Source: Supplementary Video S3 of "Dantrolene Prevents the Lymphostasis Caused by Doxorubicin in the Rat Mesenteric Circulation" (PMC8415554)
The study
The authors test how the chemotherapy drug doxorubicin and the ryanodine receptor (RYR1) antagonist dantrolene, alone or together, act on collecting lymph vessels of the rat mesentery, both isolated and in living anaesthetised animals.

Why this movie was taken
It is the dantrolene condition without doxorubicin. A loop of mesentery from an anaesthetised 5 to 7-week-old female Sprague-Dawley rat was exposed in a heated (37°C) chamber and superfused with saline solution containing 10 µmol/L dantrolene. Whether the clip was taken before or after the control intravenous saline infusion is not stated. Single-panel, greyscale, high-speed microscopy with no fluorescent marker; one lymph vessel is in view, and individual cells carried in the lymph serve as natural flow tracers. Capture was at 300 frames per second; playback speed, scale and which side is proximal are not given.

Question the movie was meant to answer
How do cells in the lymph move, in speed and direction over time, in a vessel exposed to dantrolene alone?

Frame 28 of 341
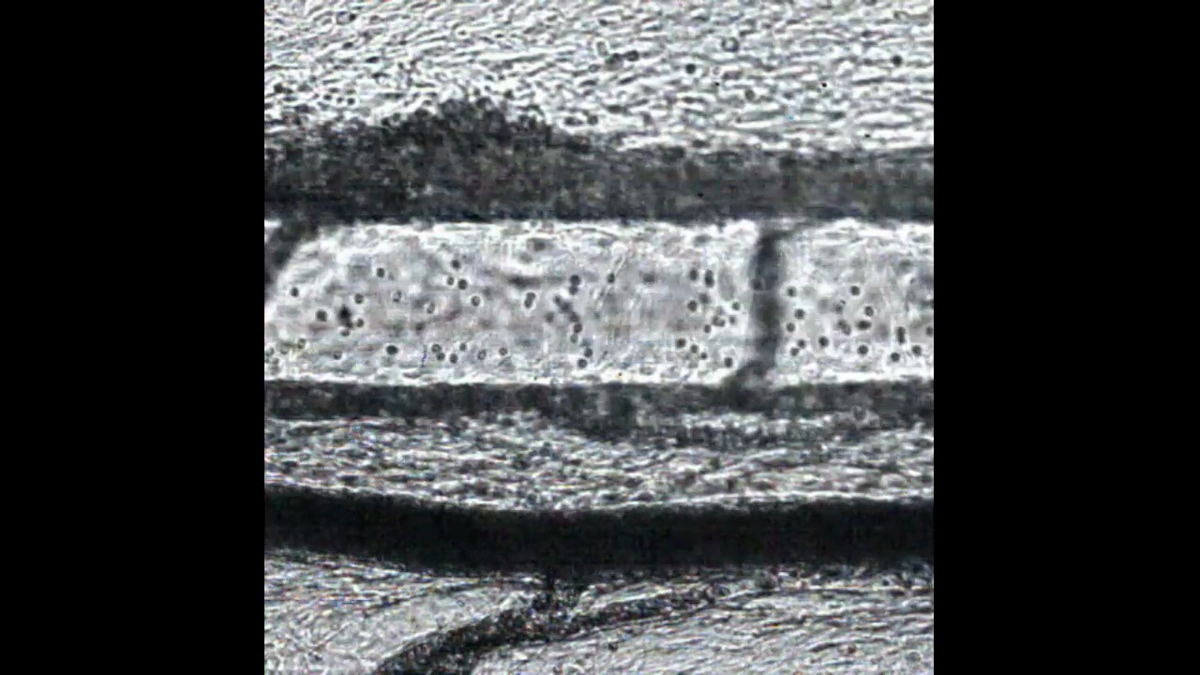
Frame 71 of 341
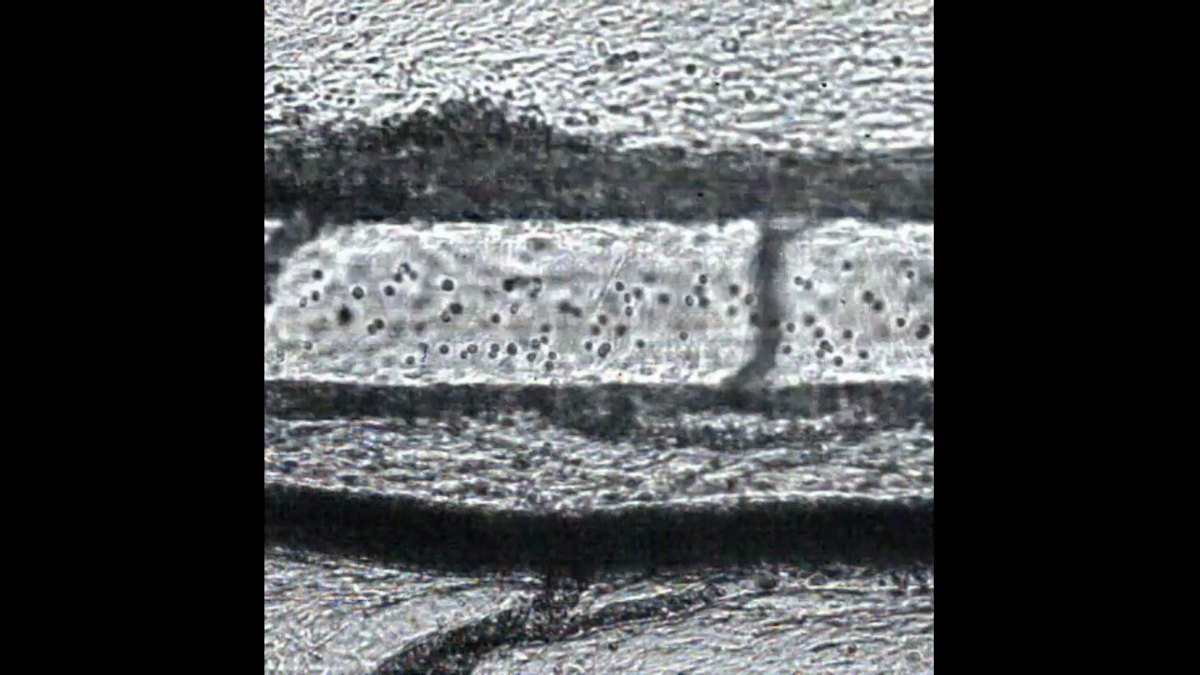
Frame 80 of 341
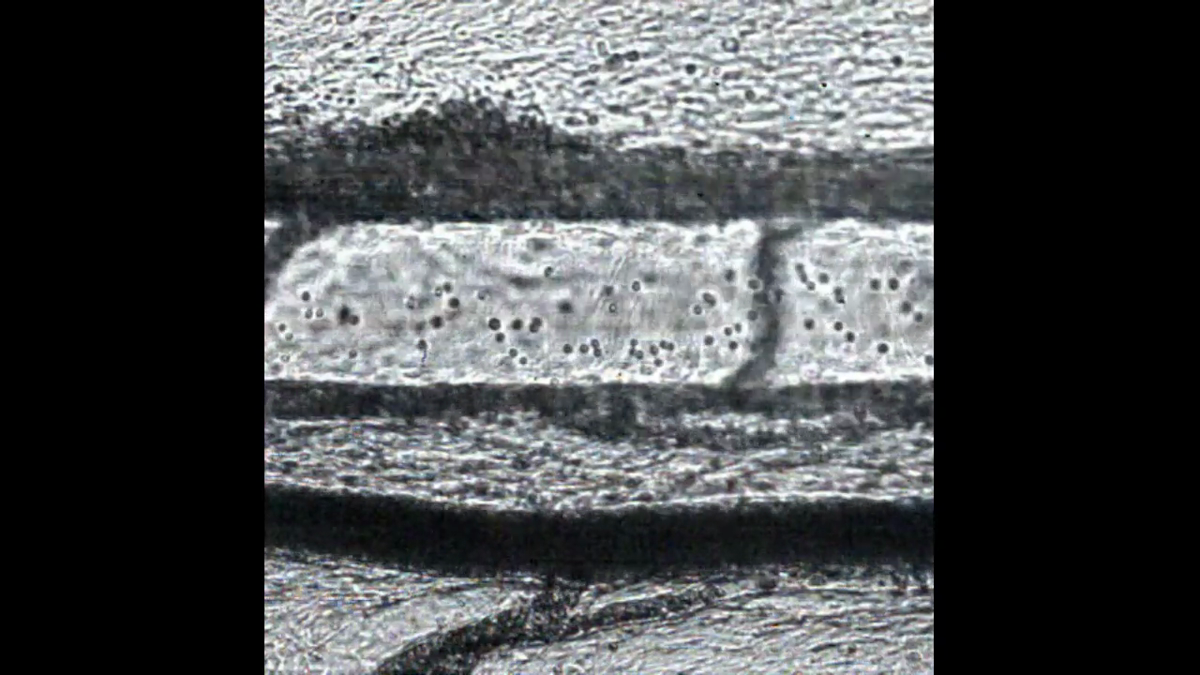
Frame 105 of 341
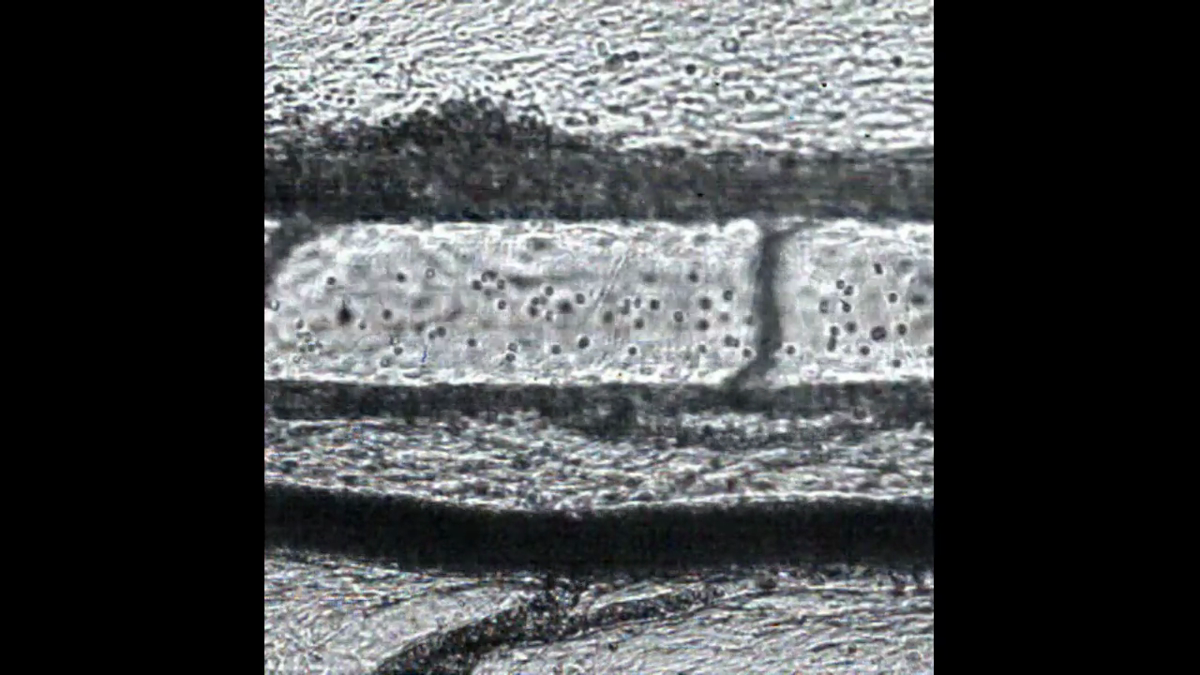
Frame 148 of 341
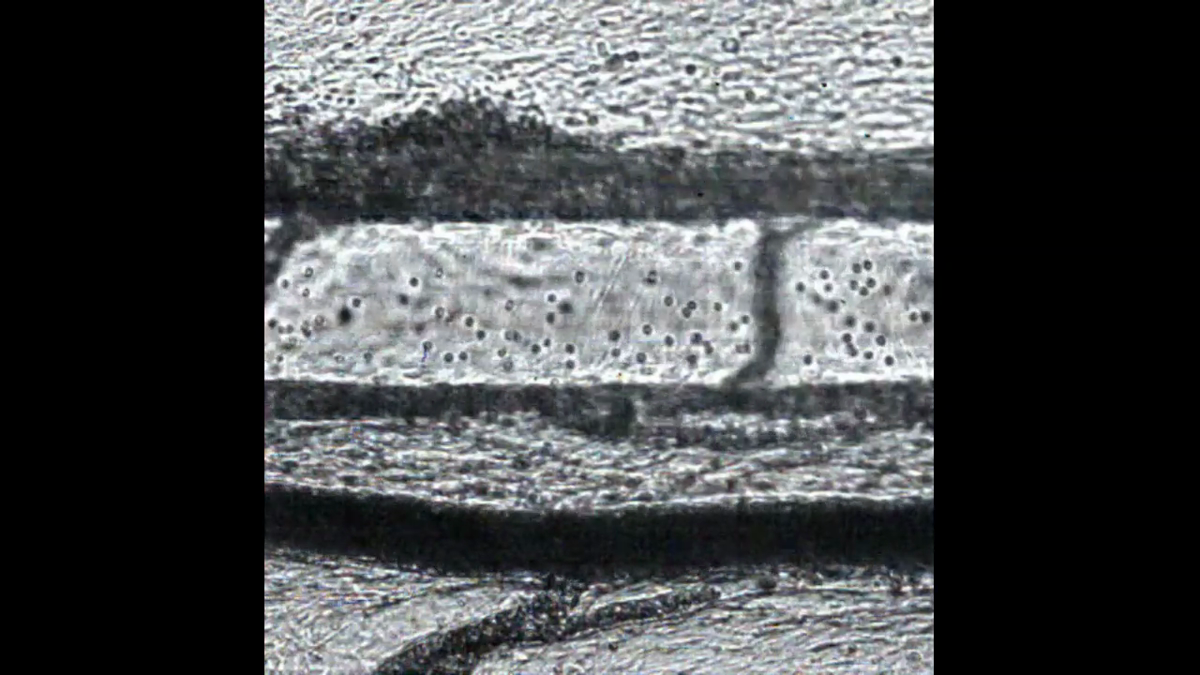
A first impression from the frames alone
Reversals keep to one clock through the whole movie, but many beats produce no reversal. Noted onsets of backflow are near frames 14, 30, 61, 123, 154, 232, 263, 279, 295 and 311. The gaps are close to 1, 2, 4, 2, 5, 2, 1, 1 and 1 times the 15.5-frame beat, so timing appears to stay in phase across the clip. Inference: a steady external rhythm, probably breathing, adds to a slower driving pressure, and lymph reverses only when the slow drive is too weak to cover the dip. Runs of consecutive reversals near 263-311 and their absence through about 190-226 fit this. Backflow would then report low forward drive and need not mean valve failure, which matters when comparing drugs by the amount of backflow.

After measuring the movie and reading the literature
Most backflow follows a breath-like tissue twitch
In one film of a rat gut lymph vessel, 10 of 12 brief backward movements of lymph began just after a tiny regular twitch of the surrounding tissue, possibly a breath, but only 10 of 21 twitch times brought a reversal, and none of the paper's three other films showed the same link.

What cannot be tested comes first. There is no breath recording, time base or breathing pause, so the cause of the rhythm is inferred. The check that could be run, repetition, came out against: 0 of 3 other movies show reversals locked to a tissue clock. Videos 2 and 4 have regular tissue twitches (33.3 and 11.85 frames) but no detectable locking; Video 1 has no clear clock. Few reversals and weaker tracking limit those negatives.

In this clip the timing is real. Mesentery outside the vessel twitches by 0.1-0.3 px every 15.6 frames. Cell velocity, measured separately, shows 12 reversals, and 10 of them begin in the first fifth of the cycle after the beat (Rayleigh p about 0.003; 9 of 11 and p about 0.01 with a stricter cut). Two, near 85 and 289, are genuine and off the clock. Only 10 of 21 beats bring a reversal. Absence around 190-213 is indirect because tracking is poor there. Tissue moves far too little to fake the cell motion.

At the ten reversing beats lymph surges forward at 58-150 px/frame around the beat, and reversal begins 1-2.3 frames later. A jolt followed by rebound fits. Breathing is the likeliest source: isoflurane without a ventilator mentioned, and a fast 2.4-frame wobble at a plausible heart-to-breath ratio, which may be aliased. Fig 3C surges, read by eye, sit near multiples of 0.91 s, but the backflow dips in 3C do not share that clock, and surges picked from this movie do not yield it on their own.

The first reader's gating does not hold as written. Flow before the beat, flow averaged around it and surge size all fail to separate reversing from other beats. Flow afterwards does (p=0.014, one of four uncorrected tests), but that window overlaps the rebound. Near-stagnant beats 169 and 247, where a fixed dip should reverse the flow most easily, did not reverse. What selects the reversing beats is unknown; valve or outlet state is untested.

The paper plots surges and backflow in Fig 3 without discussing this timing. The nearest opened papers report transient lymph backflow in mouse hindlimb (PMC4932526) and call external propulsion relatively small in mesentery (PMC7763507). Dixon's rat mesentery papers, the likeliest precedent, could not be read. What is left is one vessel with reversals timed to tissue motion: a new case of a known kind. Nothing here tests an effect of dantrolene.

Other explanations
1. Breathing plus additive slow drive with a fixed dip (first reader): timing fits; gating contradicted at beats 169 and 247 and by 1 of 4 predictors only, the contaminated one. About 15% as stated.
2. Valve or outlet state decides whether the push rebounds: could explain small pulses in the stagnant stretch, but no valve leaflet is identified (the dark band at x about 770 looks like a crossing small vessel) and nothing here tests it. About 30% as a contributor.
3. Intestinal slow wave or peristalsis sets the clock: expected slower and smoother, but with no time base it is not excluded. About 15%.
4. Intrinsic lymphatic contraction sets the clock: a constant period in tissue on both sides argues against; lumen edge spacing stays at 161.3 px, SD 0.4, though those edges may partly be fat or blood vessels. About 5% for the clock; the slower rises in forward flow may still be lymphatic pumping.
5. Camera, stage or compression artefact: tissue moves 0.1-0.3 px, cells 18-56 px backwards, visible by eye. A few near-identical frame pairs exist but read as zero motion. About 1%.

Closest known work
Nearest opened: PMC4932526, Doppler OCT of mouse hindlimb lymph: transient backflow in 5 of 37 pulsatile recordings and faster oscillatory flow with limited net transport in 4 measurements; same kind of event, but not timed against tissue motion. PMC7763507 (opened): review; cardiac and respiratory propulsion known, described as a relatively small contribution in mesentery. PMC8415554 (source, opened): plots surges and backflow without timing. Abstract openings only: PMC12828174 (thoracic duct and respiration, inconsistent findings), PMC11837973 (ventilation-dependent lung lymph flow, mice). PMC1989687 (Dixon 2007, rat mesenteric cell tracking) was not available; Dixon 2005 and 2006 also unread and may already report breathing effects. Left as new: in one rat mesenteric clip, 10 of 12 reversals timed to a twitch measured in tissue outside the vessel.

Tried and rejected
Plain +-60 px cross-correlation saturated; replaced. Per-beat twitch check failed to run. Dip depth against flow before, surge, flow after and mean slow flow: rho 0.15, 0.22, 0.47 (p=0.055), 0.30, none significant. Reversal against four predictors: only flow after, p=0.014 uncorrected. Main-movie surges alone do not give the clock (p=0.19), Fig 3C reversals scattered, 3A all surges p=0.06. Locking in Videos 2 and 4 not detected.

